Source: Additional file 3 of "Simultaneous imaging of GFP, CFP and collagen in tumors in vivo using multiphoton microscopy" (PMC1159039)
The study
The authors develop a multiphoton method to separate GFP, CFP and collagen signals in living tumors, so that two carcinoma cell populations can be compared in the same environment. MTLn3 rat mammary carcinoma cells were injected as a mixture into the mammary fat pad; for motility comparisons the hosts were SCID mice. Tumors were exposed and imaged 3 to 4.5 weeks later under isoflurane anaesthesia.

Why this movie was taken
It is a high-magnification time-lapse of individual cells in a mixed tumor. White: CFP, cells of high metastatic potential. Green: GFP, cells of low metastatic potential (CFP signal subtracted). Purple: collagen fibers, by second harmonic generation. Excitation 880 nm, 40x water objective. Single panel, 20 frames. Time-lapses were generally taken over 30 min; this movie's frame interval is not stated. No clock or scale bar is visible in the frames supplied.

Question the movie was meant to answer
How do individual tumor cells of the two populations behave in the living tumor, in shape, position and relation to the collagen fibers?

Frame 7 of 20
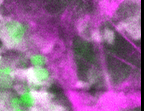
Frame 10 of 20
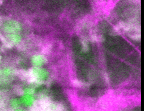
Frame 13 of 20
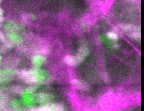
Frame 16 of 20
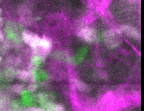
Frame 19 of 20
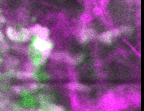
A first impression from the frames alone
A thin CFP-channel cell turns, crosses the collagen band and heads inward to the nest, fast enough to question its identity. Seen: a blunt finger enters the compartment at frame 10, hooks toward the band (frames 12-13), puts a bright front on the band (13), broadens beyond it (14) and clears its rear from the compartment (15). The collagen nearby hardly moves. The stretched body is clearly thinner than the GFP tumor cells. Inference: if the 20 frames span the usual 30 min and a GFP cell is 10-15 micrometres across, three diameters in five frames is roughly 4-6 micrometres per minute. That would suit a fast amoeboid carcinoma cell or a host leukocyte better than slow mesenchymal crawling. The inward direction is also unexpected for cells chosen for metastatic spread. The interval and scale are not stated, so the speed is conditional.

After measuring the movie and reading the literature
Fast cancer cell movement, already shown in paper
One cyan-labelled cell, most likely a cancer cell, squeezes along a curved path across a collagen band toward a tumor nest at about 2 to 6 micrometres per minute, an event the authors themselves outlined, timed and described as fast amoeboid movement along a path shared by two such cells.

The movement is real, and the authors already published it: one crossing by one cell, in one movie. What cannot be tested here is identity and depth: there are no z-stacks, spectra, host-cell marker or vessel label.

Seen. A white (CFP) finger enters the stromal compartment at frame 10, lengthens, bends toward the collagen band at frames 12-13, extends beyond it at frame 14, and its rear clears at frame 15. The front advances in order at every threshold from 15 to 40, and none of five displaced control paths shows an advance. 

Timing. Figure 4D prints these frames at 0, 3, 6 and 9 min (frames 12, 14, 16, 18, matched by eye) with a 25 um bar, giving 1.5 min per frame and about 0.61 um per pixel. The front moves about 1.6 to 5.7 um/min, mean 3.5.

Meaning. The paper describes amoeboid cells with edges up to 8 um/min and cells following the same path, citing this movie. Fast fronts of 22-250 um/h are known in another mammary carcinoma model. The mean speed therefore does not question carcinoma identity, though one step exceeds that range. A leukocyte is not excluded but nothing except speed suggests it. One inward track does not conflict with a population's metastatic label.

Against. The field is not still: upper collagen shifts about 19 px and the SHG pattern changes, though the bottom mass is fixed. The cell is not reliably thinner than GFP cells. A nest blob precedes the front at frame 14 with a signal gap between them, so the last leg is ambiguous, although no CFP body remains on the path at frame 16. A second CFP occupant appears to jump about 29 px in one frame, so later frames may include out-of-plane entry. 

Left over. At frames 16-17 a green-only occupant lies on the path between the two CFP cells; it shows in the printed 6 min panel, unmarked. The nearest opened work is co-invasion of invasive and poorly invasive melanoma cells on matrix tracks. But the green fills about 24 um within one frame, dim green was in that compartment before, and mean green over the patch dips. Travel along the path is therefore not shown; it is a single-event lead at about 25%.

Decisive test: raw simultaneous channels in z-stacks, with host myeloid and vessel labels.

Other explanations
1) Focus drift revealing stationary cells in turn, about 12%. For: SHG changes, top-right block shifts, later one-frame appearances on the path. Against, for f10-15: strict order, rear clearing, fixed bottom SHG.
2) Host leukocyte (autofluorescence or engulfed CFP), about 5%. For: speed. Against: bright CFP-channel body, size near small GFP tumor cells, speed reported for tumor cells. Untested by marker.
3) Passive transport in a lymphatic or vessel, about 3%. For: fixed, re-used curve. Against: slow, deforming front. Untested by vessel label.
Separate issue: the authors' 3->6 min link (f14->f16) is ambiguous because a nest blob precedes the front, though the body has left the path by f16. This does not affect the f10-14 speed.

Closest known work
PMC1159039 (opened): same event, cells, speed class and path; left over are only the unmarked green occupant and the early nest blob. PMC4227649 (opened): fast locomotion of MDA-MB-231 cells in vivo, singly or in streams, 22-250 um/h; different line, no mixed tumor populations. PMC8234170 (opened, passages): streaming on fibers; MTLn3 1.2 um/min on 1D fibers in vitro; alternating tumor cells and macrophages. PMC4542310 (opened, passages): invasive and poorly invasive melanoma cells co-invade on ECM tracks in zebrafish xenografts; nearest to the green-occupant lead, but different tumor and end-point invasion assays rather than a single shared path filmed in minutes. PMC9343607 (abstract only): 4T1 and 67NR cooperative invasion in spheroids. PMC3908591 and PMC3113666 (multicellular streaming) could not be opened; titles from a reference list.

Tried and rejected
An earlier reading that red drops below its pre-arrival level at f16 was an artefact of SHG fading: after fade correction it returns to about baseline. Earlier f15 front speed dropped as threshold-dependent. Whole-frame phase correlation gave near-zero shift despite visible local shifts; replaced by patch matching. Band narrowing not supported by half-width at y=70. Segmentation after f15 merges with the nest; no cell-level track claimed. Drift of the dark scan stripe (row 96->80) has no assigned cause. Additional file 1 tracker is crude.

